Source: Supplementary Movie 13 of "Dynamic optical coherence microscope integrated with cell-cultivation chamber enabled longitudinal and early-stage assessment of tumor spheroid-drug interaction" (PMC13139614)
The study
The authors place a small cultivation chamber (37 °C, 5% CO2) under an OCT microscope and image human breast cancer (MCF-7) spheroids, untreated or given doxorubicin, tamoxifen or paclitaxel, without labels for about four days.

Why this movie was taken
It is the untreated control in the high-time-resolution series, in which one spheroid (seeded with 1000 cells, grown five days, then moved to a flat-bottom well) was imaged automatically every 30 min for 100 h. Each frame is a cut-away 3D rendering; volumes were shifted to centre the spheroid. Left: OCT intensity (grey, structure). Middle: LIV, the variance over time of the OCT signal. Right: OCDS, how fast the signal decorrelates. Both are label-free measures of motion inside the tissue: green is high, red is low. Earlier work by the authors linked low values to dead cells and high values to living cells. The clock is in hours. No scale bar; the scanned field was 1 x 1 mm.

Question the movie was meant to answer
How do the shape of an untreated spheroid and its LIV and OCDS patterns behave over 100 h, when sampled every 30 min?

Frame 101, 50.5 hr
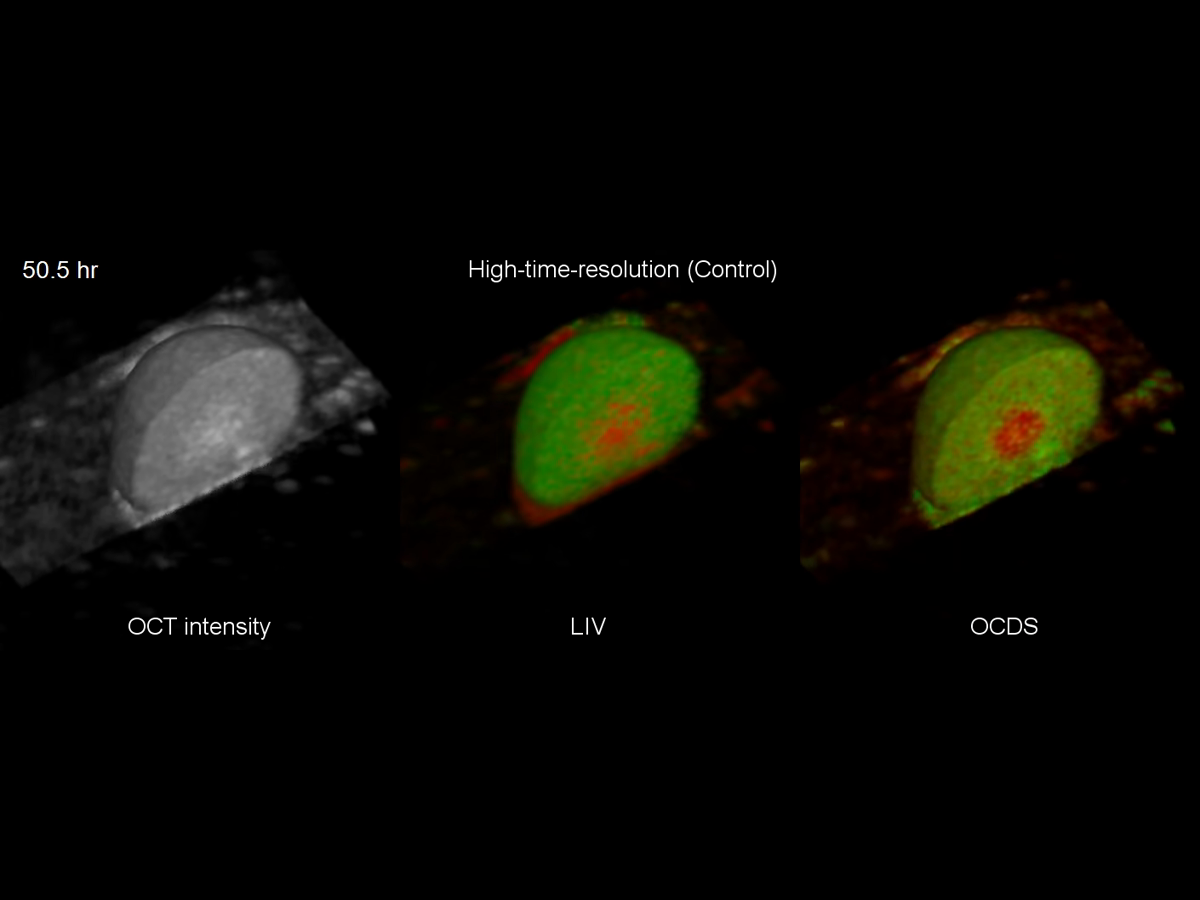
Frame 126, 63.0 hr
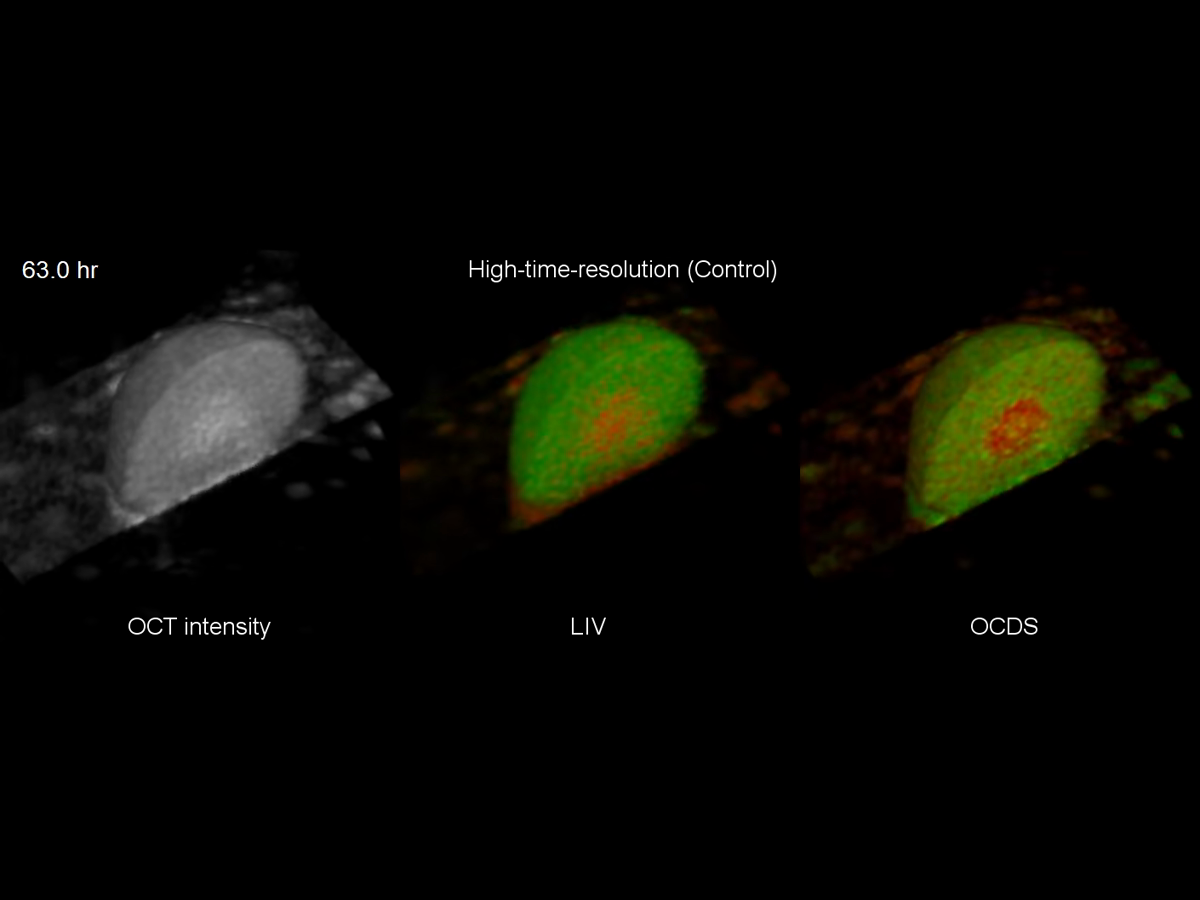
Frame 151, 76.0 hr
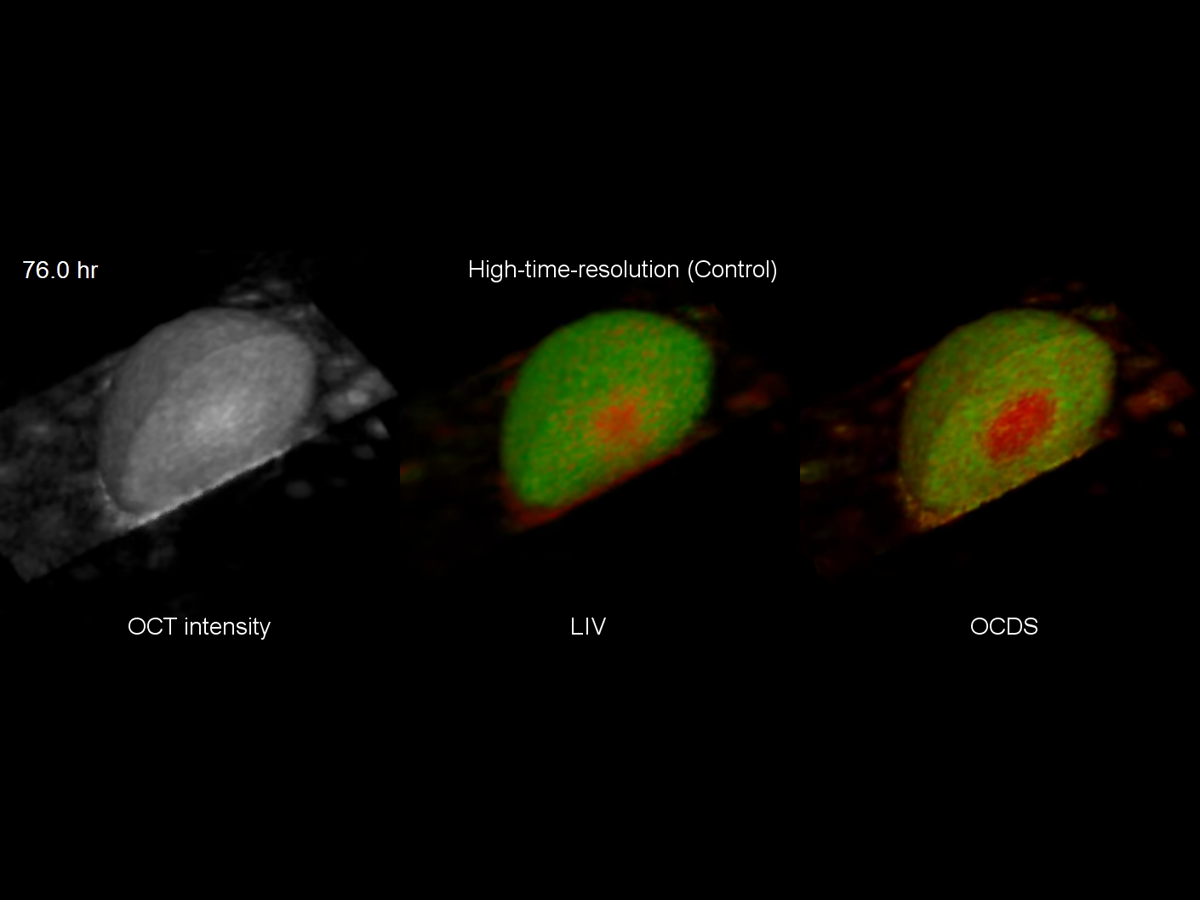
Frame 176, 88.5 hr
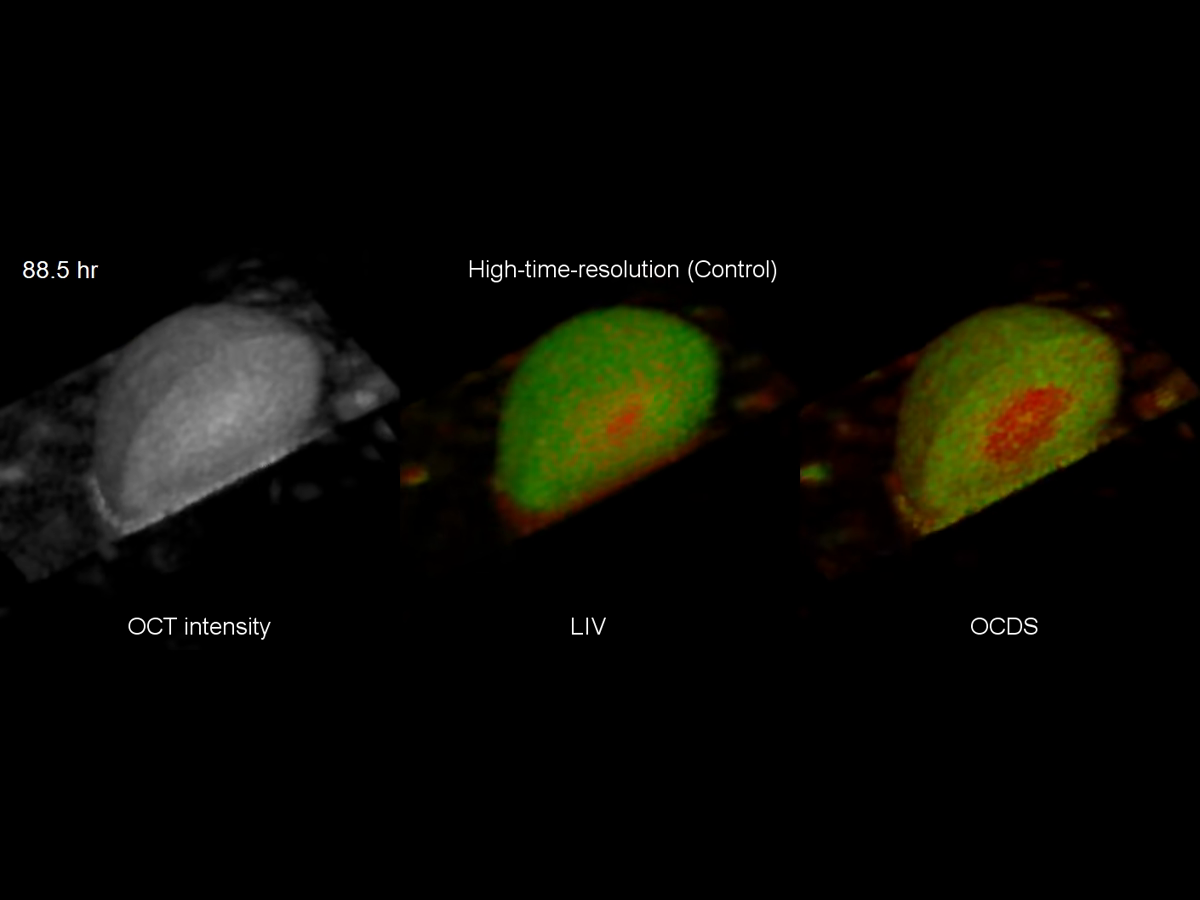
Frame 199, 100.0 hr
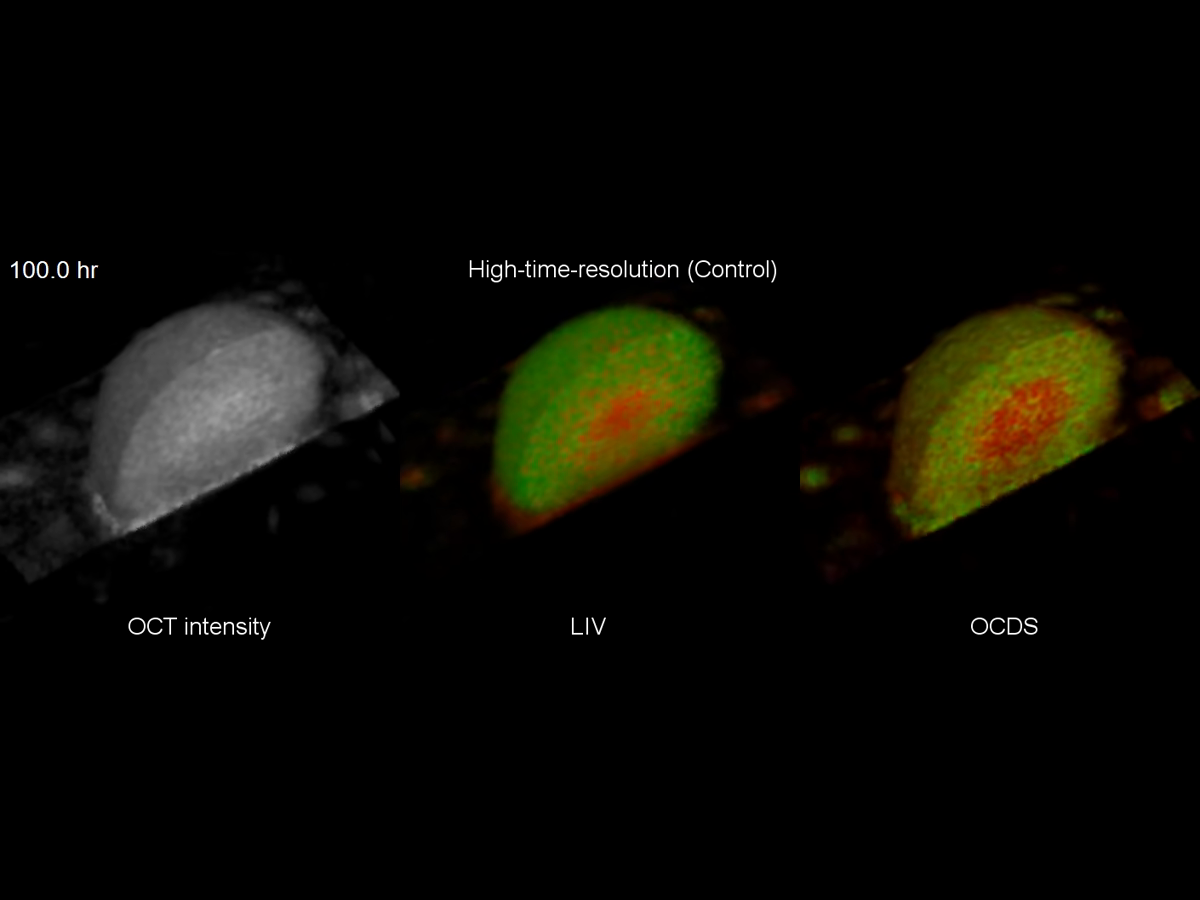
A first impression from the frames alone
Brief disturbances may act as a mechanical probe of what low OCDS means. Frames: when the base or debris rises in OCDS (48.5, 57, 63, 100 h) or both measures are disturbed (94 h), the low-OCDS core turns patchy and partly rises. It is solid again at later undisturbed times up to 91.5 h. Inference: a nearly static core could respond as static debris does, because added jitter gives it new decorrelation. Tissue that already decorrelates faster than the sampling would have little correlation left to lose, so its OCDS need not rise. The patchy rise therefore leans toward part of this core being truly slow, unlike the very fast decorrelation suspected in earlier MCF-7 work. The background mentions no such use of accidental jitter. Noise or phase effects could behave differently.

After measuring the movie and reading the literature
Disturbed scans reveal little about the core
In some scans an outside disturbance seems to have changed the motion readout of one tumor ball and its dish, but the inner core did not react the way the motionless dish and debris did, so these accidents cannot by themselves tell whether the core is nearly still or moving too fast to follow.

The decisive tests, raw autocorrelation curves and controlled vibration, cannot be run on rendered colour, so cause and mechanism stay untested.

The first reader saw the red, low-OCDS core of an untreated MCF-7 spheroid turn patchy when dish or debris also changed, and argued that the core behaves like static debris and is therefore truly slow.

Brief changes are there in part. At 63 and 94 h the core clearly rises (+11.9 and +16.8 against a null limit of 5.4). At 48.5 and 57 h the rise over the whole core is within noise (+4.5, +5.2), though 48.5 h is patchier. At 94 h the core lifts evenly.

The events are not of one kind. Choosing them from the base alone, 19 fast-type events raise OCDS in base and debris with base LIV flat. The core exceeds the null in 2 of 19, about chance, and debris rises more than core in 18 of 19. In 8 slow-type events base LIV rises; the core exceeds the null in 7 of 8 and rises more than debris in 7 of 8, while base OCDS falls in 6 of 8. My first hand-picked lists had exaggerated this, and the slow count weakens to 11 of 20 at a looser threshold. Core and debris have the same quiet OCDS, so the stated similarity to debris fails, although a weak graded core response within fast events remains (rho 0.45).

It does not repeat in three treated spheroids (fast 0 of 3, slow 2 of 14), with poorer references. Brightness and block timing do not explain the events.

Simulated speckle at the paper's timing favours a mostly static core with a few per cent of an uncorrelated component: low OCDS, LIV near 3 dB2, weak answer to fast jitter. Wholly fast speckle predicts LIV near 30. But the model puts debris above core under slow drift, opposite to the movie, and quiet LIV alone already argues against an all-fast core. Motion or noise as the source of the remainder is undecided.

The source shows this spheroid at selected times, 60 and 100 h included, without comment (Figs 7, S4), and reads another control core as fast (Fig. S9). Published curves show an MCF-7 core very weakly correlated at the first delay, the reader's own refuting condition, though static signal with noise does likewise in my model. Vibration making static tissue look dynamic is known; ambient vibration is already a stiffness probe.

Verdict: probable disturbance artefacts in one spheroid; the inference is only partly supported, and not by the argument given.

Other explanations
(a) Core static exactly like debris (the first reader's analogy). Same quiet OCDS hue (15.9, 16.8), yet debris exceeds core in 18 of 19 fast events and core exceeds debris in 7 of 8 slow ones. For it: weak graded response (rho 0.45). About 7%; possible if noise floor or softer coupling hides it.
(b) Core wholly too fast for 205 ms sampling. For: published MCF-7 core autocorrelation very low at 204.8 ms and high early-delay OCDS (PMC10505213); high swiftness in another control core (Fig. S9); core hardly answers fast jitter. Against: quiet LIV about 3 of 10 dB2; core LIV and OCDS rise in slow events; model predicts LIV near 30 and no response. About 12%; a fast minority stays possible.
(c) Noise in the core mimics fast decay. For: white noise gives the same low OCDS and damped jitter response in the model. Against: core is bright in OCT intensity. About 35% as main source of the uncorrelated part; not testable on rendered colour.
(d) The spheroid moves differently from the plate in slow events (rocking, deformation). For: would explain why core exceeds debris where the model says otherwise. Untested; about 40% as a contributor.
(e) Jitter missed the core by block timing. Against: base under the core rises too. About 10%.
(f) Biological bursts. Against: base and debris change in the same frames and strong events revert by the next. Under 3%.

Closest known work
Nearest: PMC10505213 (opened). MCF-7 and HT-29 control cores have low OCDS; the MCF-7 core has low fluctuation, autocorrelation already very low at 204.8 ms and high early-delay OCDS, read as fast necrotic activity. Same core type and metrics, and it meets the first reader's refuting condition in another spheroid, although static signal plus white noise gives the same curve in my model. Left as new: only the use of accidental disturbances and the two opposite event types in one movie.
PMC12642996 (opened): vibrational noise makes static tissue look highly dynamic in swiftness. Same artefact class; other tissues and metric.
PMC11223688 (opened): splits OCT autocorrelation into white noise, motile and stationary parts; fixed spheroids drop at once and then stay flat. Same decomposition; no jitter.
PMC8606131 (opened): introduces 3D LIV/OCDS; low-OCDS MCF-7 core read as necrosis or low activity; fast dynamics (tens of ms) not measurable at this rate.
PMC10858208 (opened): MCF-7 control cores with low LIV and OCDS that enlarge and match dead-cell stain.
PMC10195840 (opened): ambient vibrations with OCT as a passive mechanical probe of cells and organoids, with noise-bias correction. Same probe idea; measures stiffness.

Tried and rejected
Base OCDS as the single index of disturbance: core OCDS does not follow it overall (Spearman -0.18; slope 0.07, CI -0.01 to 0.13), and base falls in most slow events.
Hand-picked event lists: withdrawn in favour of automatic ones, which shrank the slow core rise from 17.2 to 11.6 (low-LIV part 13.3) and the fast rise from 4.7 to 1.9 (2.8).
Earlier permutation test for 19 fast events on a small central ellipse (+2.5, p=0.005): a small mean effect exists there, though single events rarely exceed noise.
Brightness or focus change: within about 2 SD. Block timing: base rises along the edge.
Splitting the core by quiet LIV: graded in slow events (17.2, 12.8, 9.1), not in fast ones (4.7, 2.0, 3.4), on the hand-picked lists.
First simulation: fully dynamic speckle of 20 s correlation time has high OCDS (4.7e-4), so 'slow' and 'static' are not interchangeable.
Searches for vibration or jitter as a probe of dynamic OCT: checks.
Not possible here: raw autocorrelation, controlled vibration.

